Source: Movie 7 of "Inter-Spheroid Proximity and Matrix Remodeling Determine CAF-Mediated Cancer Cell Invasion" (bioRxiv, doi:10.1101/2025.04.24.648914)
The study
The authors embed spheroids of human 19TT breast CAFs (hTERT-immortalized) and/or MCF7 luminal breast cancer cells in 3D collagen-I gels (3 mg/ml) and film the cells and the matrix, with or without the broad-spectrum matrix metalloproteinase (MMP) inhibitor Batimastat (BB-94, 30 µM).

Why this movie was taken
It is the vehicle control for the MMP-inhibitor experiment, with a single 19TT CAF spheroid, no MCF7 cells and no inhibitor. White: H2B-GFP, marking CAF nuclei, so cell bodies are not seen. Green: collagen fibers, imaged by confocal reflection without a dye. One panel. Images were taken every 2 h; the printed clock runs from 0 h to 24 h (13 frames). The methods put time zero at about 1 h 10 min after seeding, just after the collagen gelled. 10x objective; the acquired field was about 849 µm wide. A scale bar is shown but its length is not stated for the movie.

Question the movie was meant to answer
Without MMP inhibition, what do the CAFs do over 24 h, and does the collagen around them change, and if so where and when?

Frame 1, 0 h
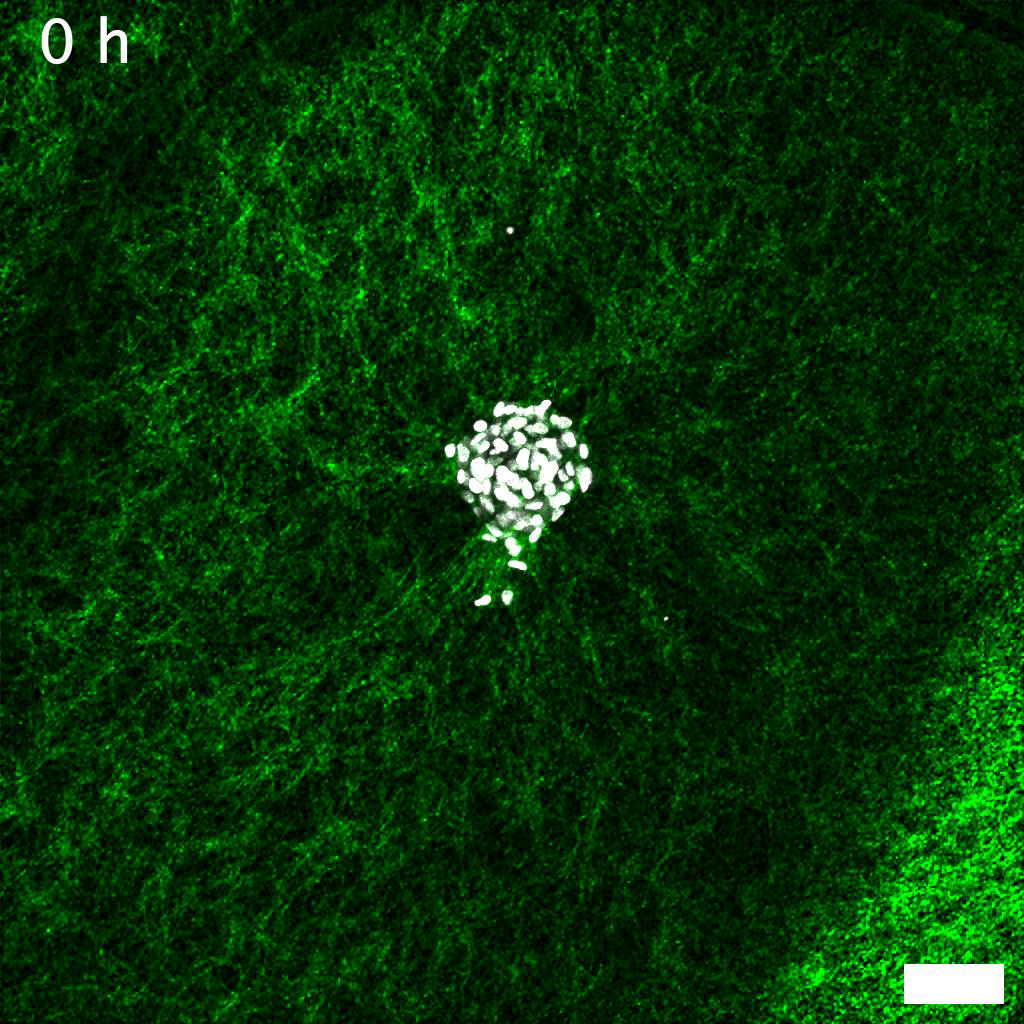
Breast CAFs packed into a spheroid are facing a freshly set collagen-I network, which they can reshape in two ways. In other fibroblast work, cells grip fibrils through integrins and pull with actomyosin, aligning and densifying the matrix. They also cut collagen with MMPs, notably membrane-bound MT1-MMP, widening pores that would otherwise stop the stiff nucleus. With no inhibitor here, both routes are open, so this movie gives the baseline against which MMP blockade can be judged. H2B-GFP reports only nuclei, so protrusions may reach well beyond the last visible nucleus.

Nearly all the CAFs are still together in a compact ball roughly 115 µm across, with collagen close to most of its border. The exception is one pole, where a few nuclei trail out to about 60 µm. These cells may be early leaders, but after little more than an hour they could equally have been displaced during embedding. Collagen beside them already runs in strands converging on the spheroid, with strong signal at its base, which suggests early traction, although flow during gelation could also align fibers. Elsewhere the network is mostly a patchy mesh, and no cleared zone is evident around the spheroid. The very bright far corner is probably uneven reflection, not cell-made collagen.

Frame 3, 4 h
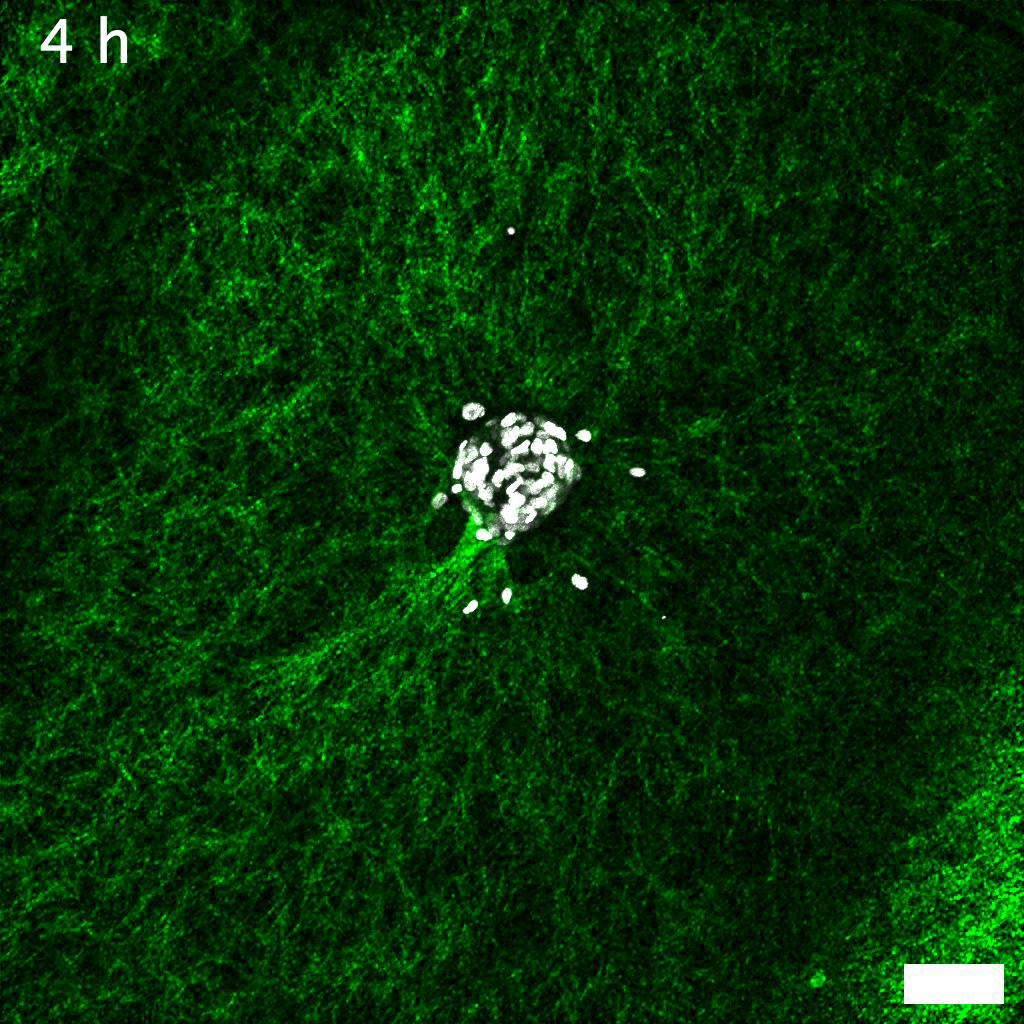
The CAFs are pulling collagen toward the spheroid while the first cells leave it. At the pole where strands already converged, fibers have gathered by 2 h and tightened by 4 h into a dense bundle rooted at the border and fanning out about 200 µm. This continued strengthening makes cell traction a better explanation than gelation flow alone, probably through actomyosin force on integrin-bound fibrils. Some brightening could still come from fibers turning into a better-reflecting orientation.

Invasion mostly appears between 2 and 4 h: separate nuclei now lie on several sides, up to about 50 µm from the border, though some may have entered from another focal plane. The outermost pair at the original pole has hardly advanced and sits beside the bundle, so their migration is not what builds it; spheroid cells or unseen protrusions probably anchor it.

Small dark gaps now flank the bundle's base. They could be MMP-cleared collagen, fibers pulled aside, or space filled by unlabelled cell bodies.

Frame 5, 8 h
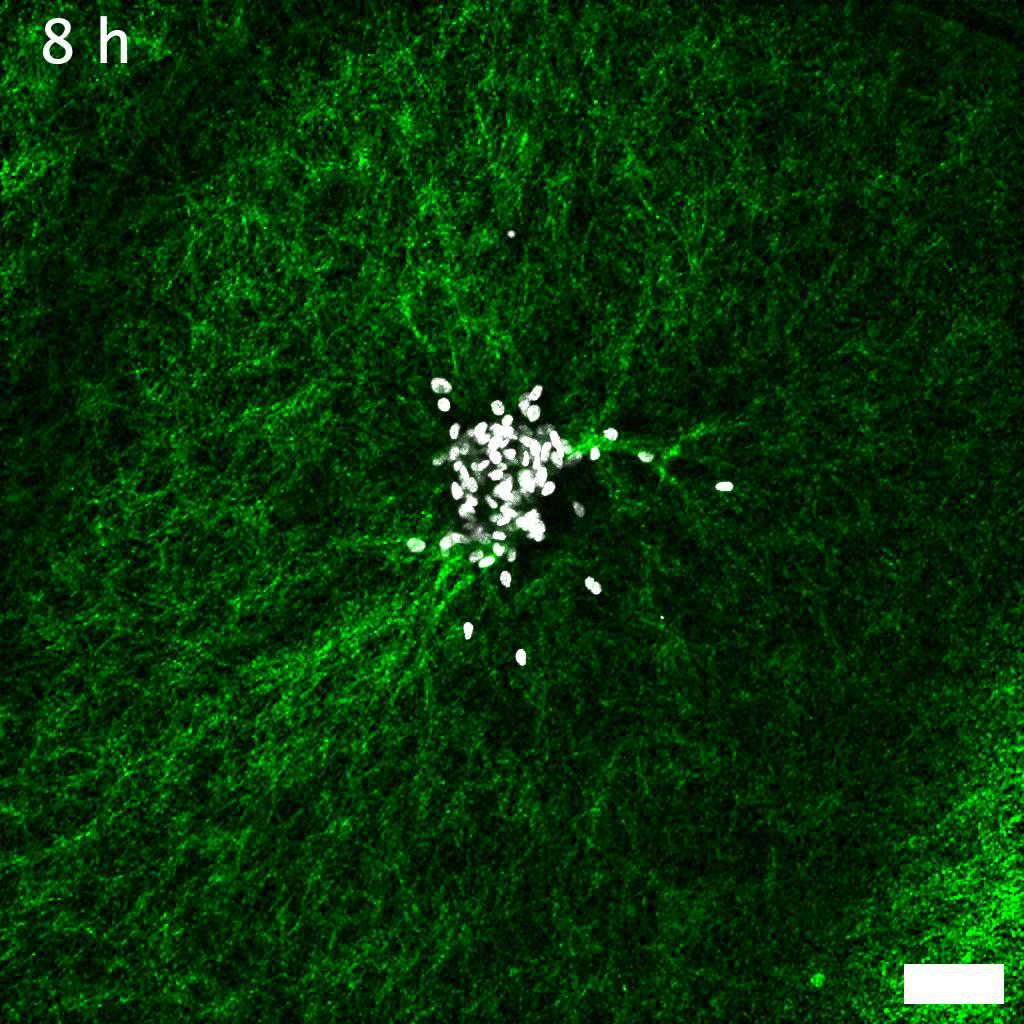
The CAFs are loosening their hold on one another and have begun remodelling collagen at a second site. Until 6 h the spheroid stays compact; by 8 h its nuclei have spread apart and its outline is ragged, suggesting weakened packing. The foremost cell on the side opposite the first bundle has advanced roughly 70 µm in 4 h, if it is the same nucleus.

Behind it, dense collagen strands appear only between 6 and 8 h, although two nuclei already lay there at 6 h and barely moved. Emigrating cells and the spheroid are therefore probably gathering fibers between them by traction. The first bundle has meanwhile splayed into several strands, with a weaker base and border cells moving onto it. Spread-out pulling, tension release, local MMP cleavage or a focal shift could explain this.

The dark gap beside the spheroid partly occupies space its border has vacated, so it is not yet evidence of degradation. Distant collagen is little changed.

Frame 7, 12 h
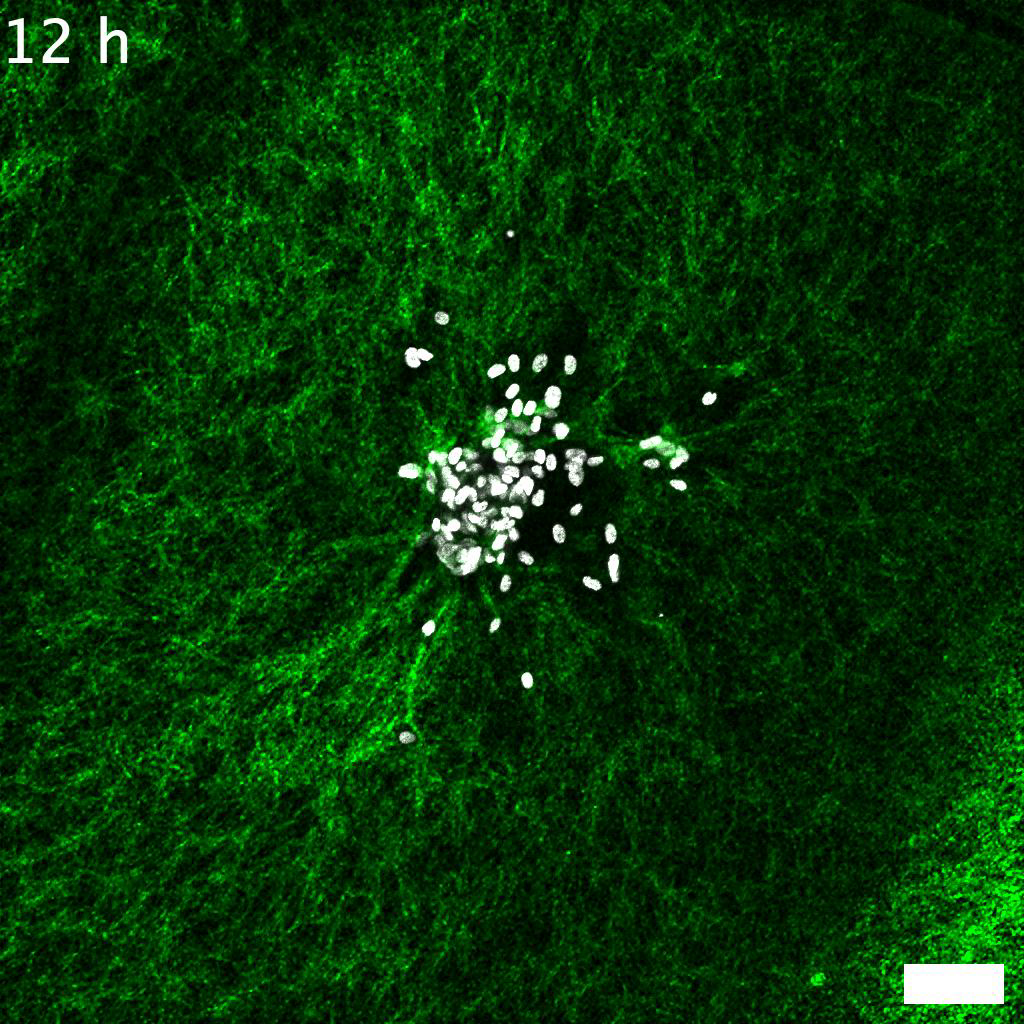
The CAFs are now streaming out along the collagen they aligned, and the tracks change as they use them. By 10 h the second bundle has become a continuous dense strand carrying a single file of nuclei. By 12 h about six nuclei cluster at its far end, fibers converge on them, and the strand behind is thinner. The cells have probably become a separate traction centre, and the strand may have been cut, have gone slack or have left focus.

At the first bundle, one nucleus appears to advance about 100 µm in 4 h, reaching the tip of a dense strand with a second cell following, as expected of contact guidance. Other cells spread outward between these two sites and at the opposite border.

Dark space beside the spheroid has widened and now holds several nuclei, so border withdrawal alone no longer explains it. MMP clearance is plausible, but displaced fibers and unlabelled cell bodies remain alternatives.

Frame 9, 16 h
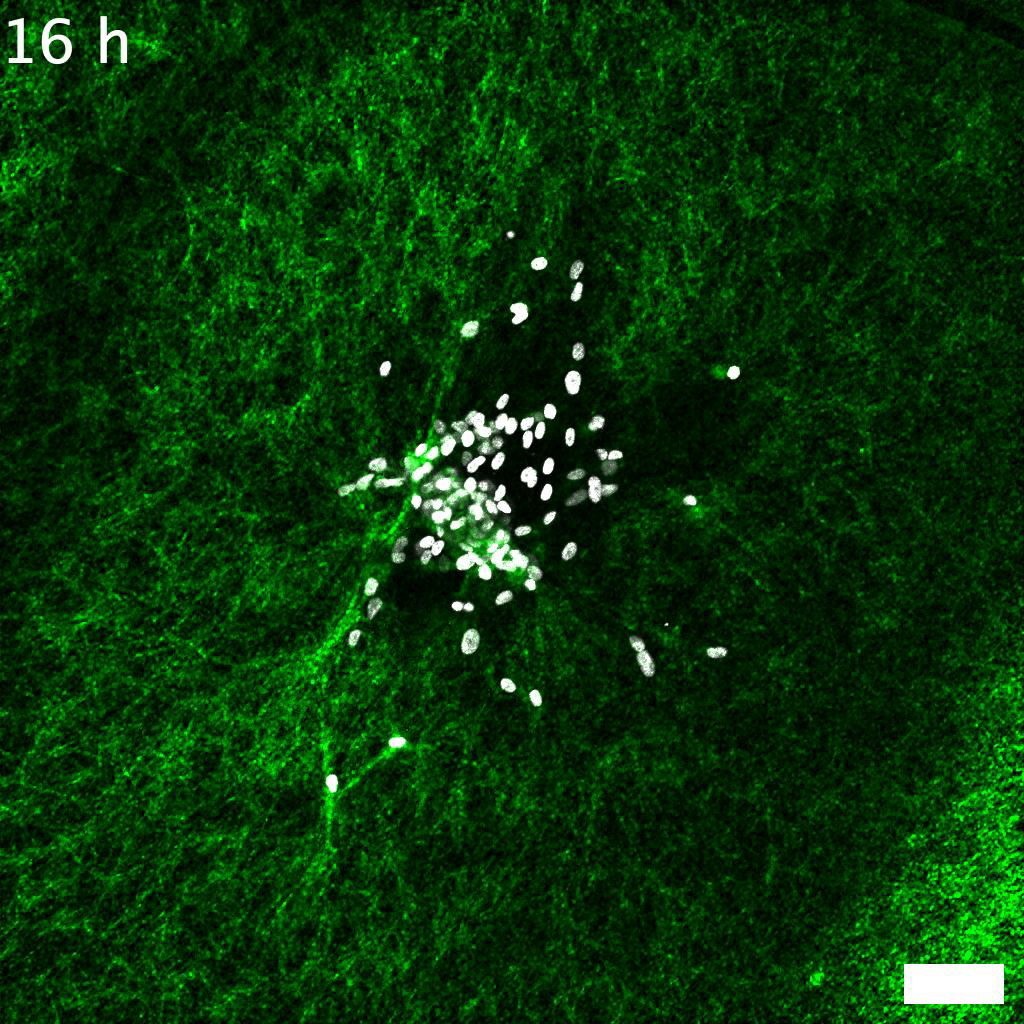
The CAFs are now dismantling some collagen tracks while consolidating others. By 14 h the second bundle and the fibers around its outpost have vanished, and the outpost has broken up. Fewer nuclei remain there and more lie nearer the spheroid, as if a taut strand was cut or lost its grip and recoiled, though 2 h sampling and focal drift leave this uncertain. A dark zone replaces the strand without equal collagen build-up at its edge, which strengthens the case for MMP clearance. Collagen signal within the cell core at 16 h may be fibers hauled inward, so pulling still contributes.

At the first bundle, the base opens into a gap by 14 h while strands gather farther out. By 16 h they form one cable skirting the spheroid. Two cells beyond it are joined by a strand about 65 µm long, suggesting mutual traction.

Meanwhile, other CAFs stream out in loose files, and distant collagen is little changed.

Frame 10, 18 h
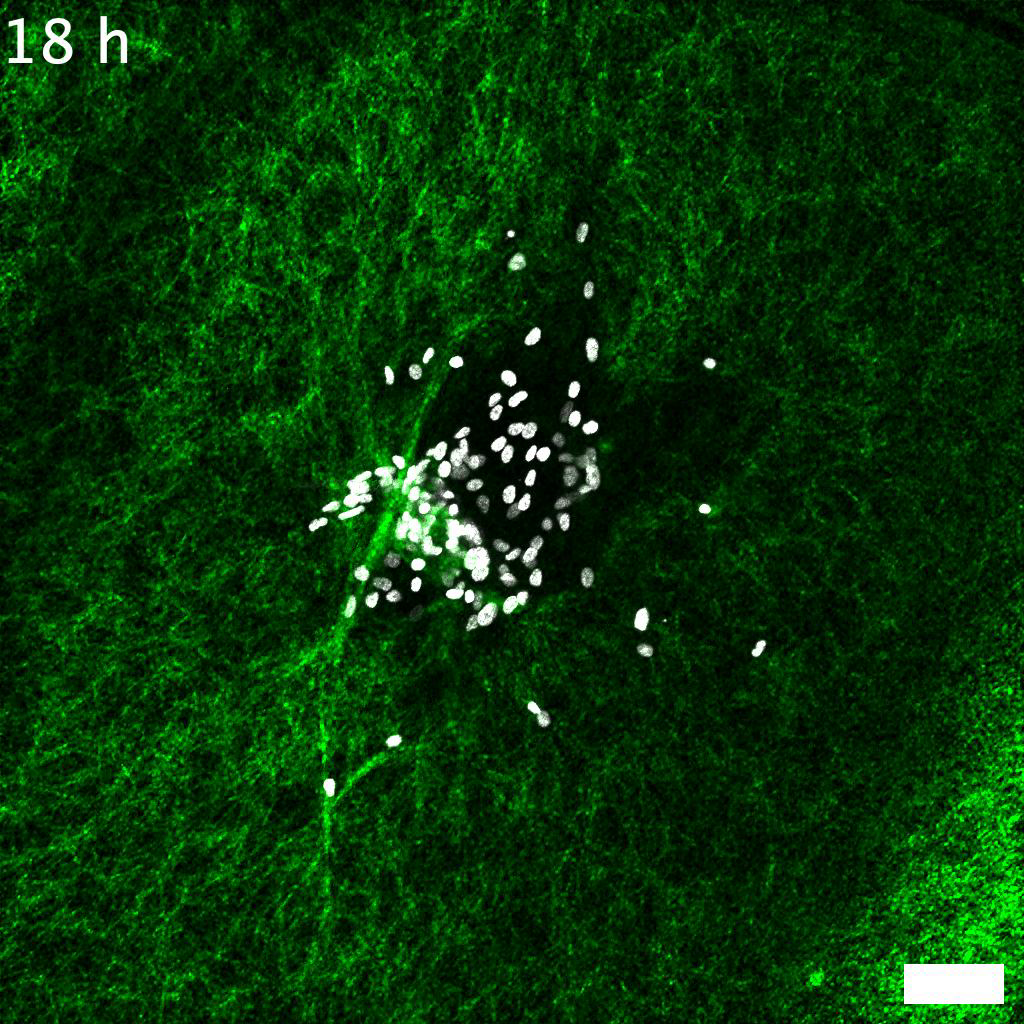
The CAFs now seem to be settling into an asymmetric layout, anchored to the surviving collagen cable with a cavity opening behind them. The densest group of nuclei, and the collagen tangled among them, have shifted about 35 µm toward the cable, which has become smoother and more continuous. With the opposing strand lost, unbalanced traction probably hauls them that way.

CAFs also breach the cable: beyond it, a file has grown from about six nuclei to more than a dozen, its front advancing about 40 µm. They cross the dense fibers, so contact guidance along the cable cannot be their only cue.

The cavity is now sharply edged, with scattered nuclei inside. The cable walls one side, so displaced fibers explain part of it, but other edges lack a comparable rim, which favours added MMP clearance. Unlabelled bodies and focus remain caveats.

Outlying CAFs move both outward and inward. The paired cells barely move, while their strand bows, perhaps as tension eases.

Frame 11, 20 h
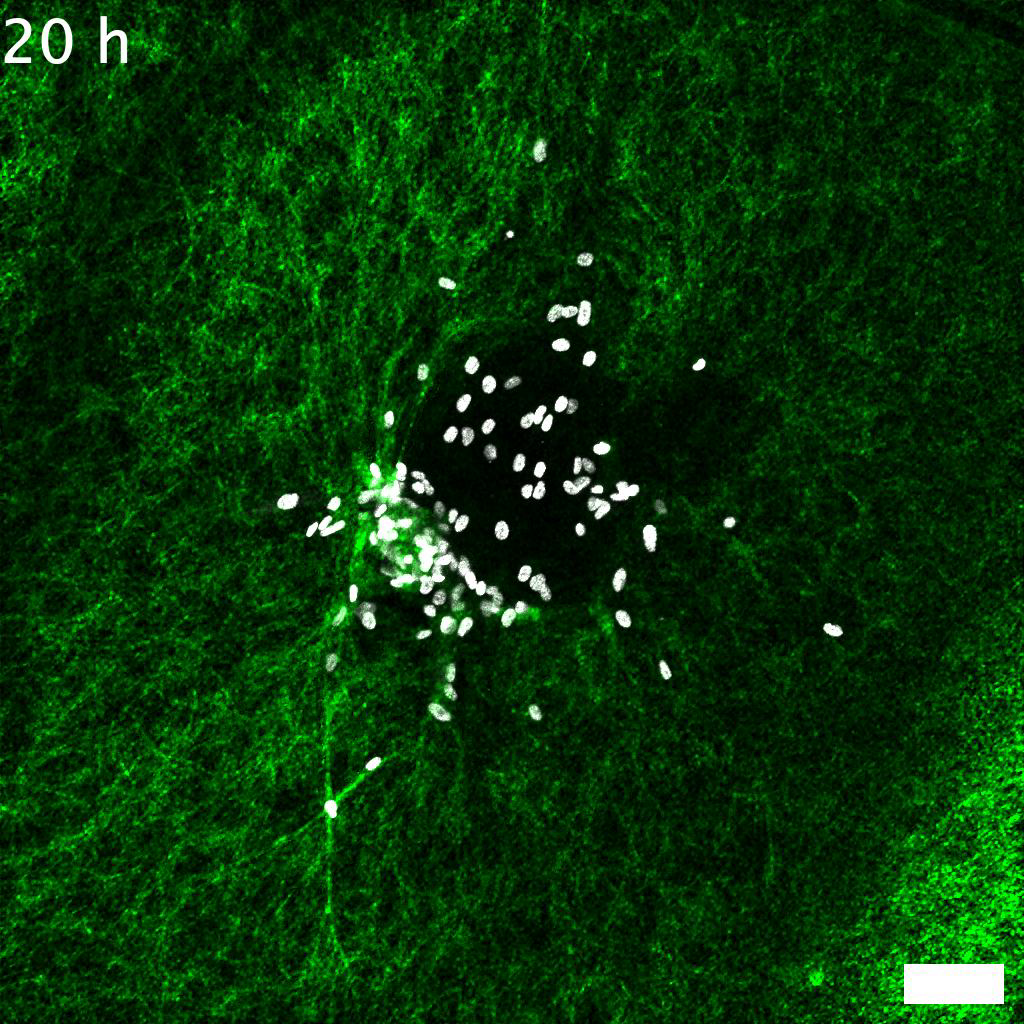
The CAFs are shifting and loosening their last main anchor, by pulling on it, re-gripping it or cutting some of its fibers. The cable that was smooth at 18 h has moved about 15–20 µm outward and spread into thinner strands that meet at a dense knot of nuclei and collagen, but it still carries dense stretches and is not severed. The file beyond it has shrunk from about a dozen nuclei to about five. The others probably merged with the knot, so the breach was partly temporary, though loss of focus is possible.

Behind the knot, the cavity has grown mainly on the knot's side, where its edge follows the retreating cells by roughly 35 µm. At the opposite edge the border has hardly moved, while collagen signal among the nuclei there has faded modestly without an equivalent rim. Local MMP cleavage or a change of focus could explain that.

A new short file exits radially on another side, and small collagen foci mark the nearby rim, probably fresh grips.

The paired cells are closer, about 50 µm apart, and their strand is straight again, with a thin line of fibers continuing beyond the lead cell on its far side. Tension has probably returned.

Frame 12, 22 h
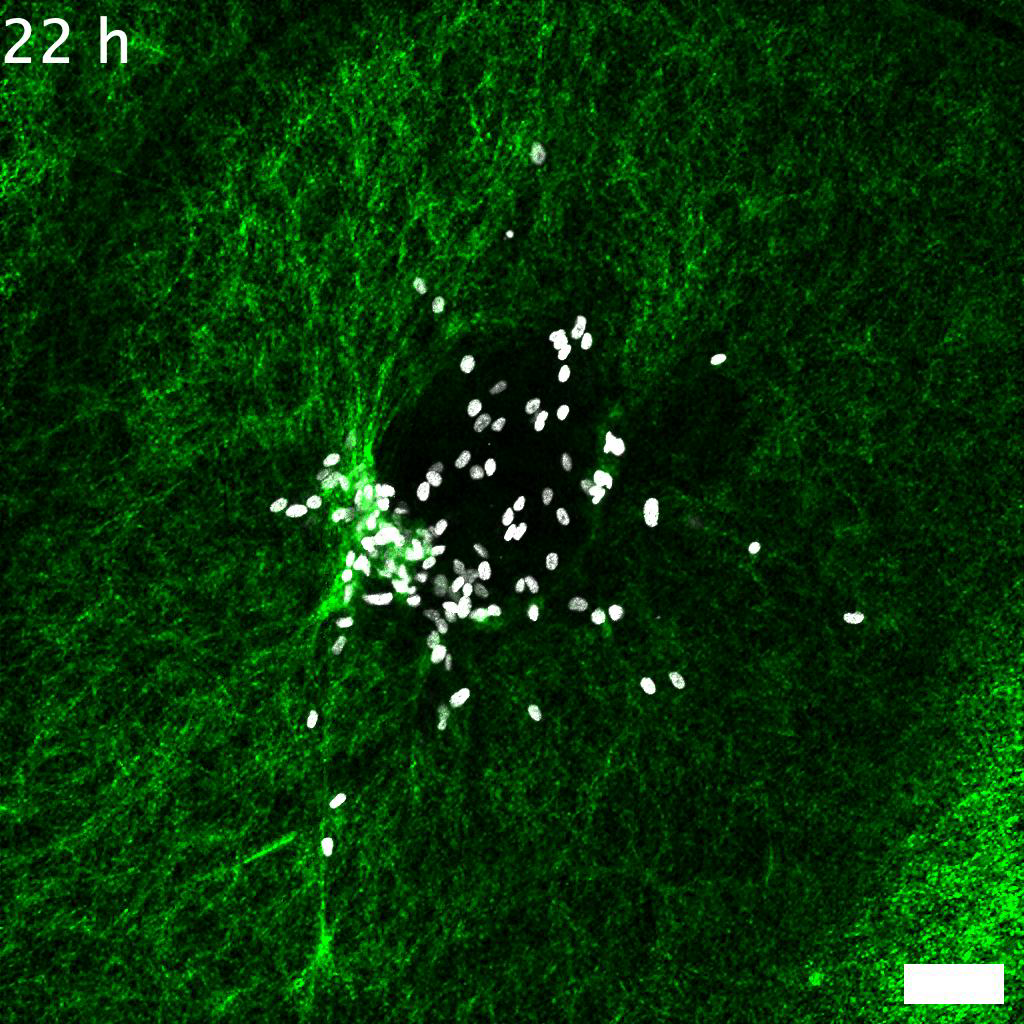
The CAFs are re-gathering their anchor: the strands that had spread at 20 h are again one dense band on the knot's outer face, with fibers fanning from both ends. The knot has moved about 20 µm outward, and more nuclei lie beyond the band. The CAFs probably release and re-grip the cable, pulling it toward them while the cavity opens behind: the cavity's knot-side edge follows by nearly 20 µm, but fibers along its upper edge shift by only about 1 µm.

The paired cells have changed track. Both seem to have moved 30–45 µm outward onto the long strand, now about 40 µm apart. The strand that joined them is gone. On the far side of the long strand, where a thin fiber line met the lead cell at 20 h, there is now a short, straight, dense segment ending free, without a nucleus. When the joining strand let go, fibers on that side may have recoiled and bunched, or an unseen cell body may be holding them. Fibers also converge about 90 µm ahead of the lead nucleus, perhaps at an unlabelled protrusion.

The cavity persists with scattered nuclei. At its opposite edge, cells again sit beside dense collagen, with signal back at about its 18 h level, so the fade at 20 h was not purely permanent loss. Local pulling or refocusing contributes.

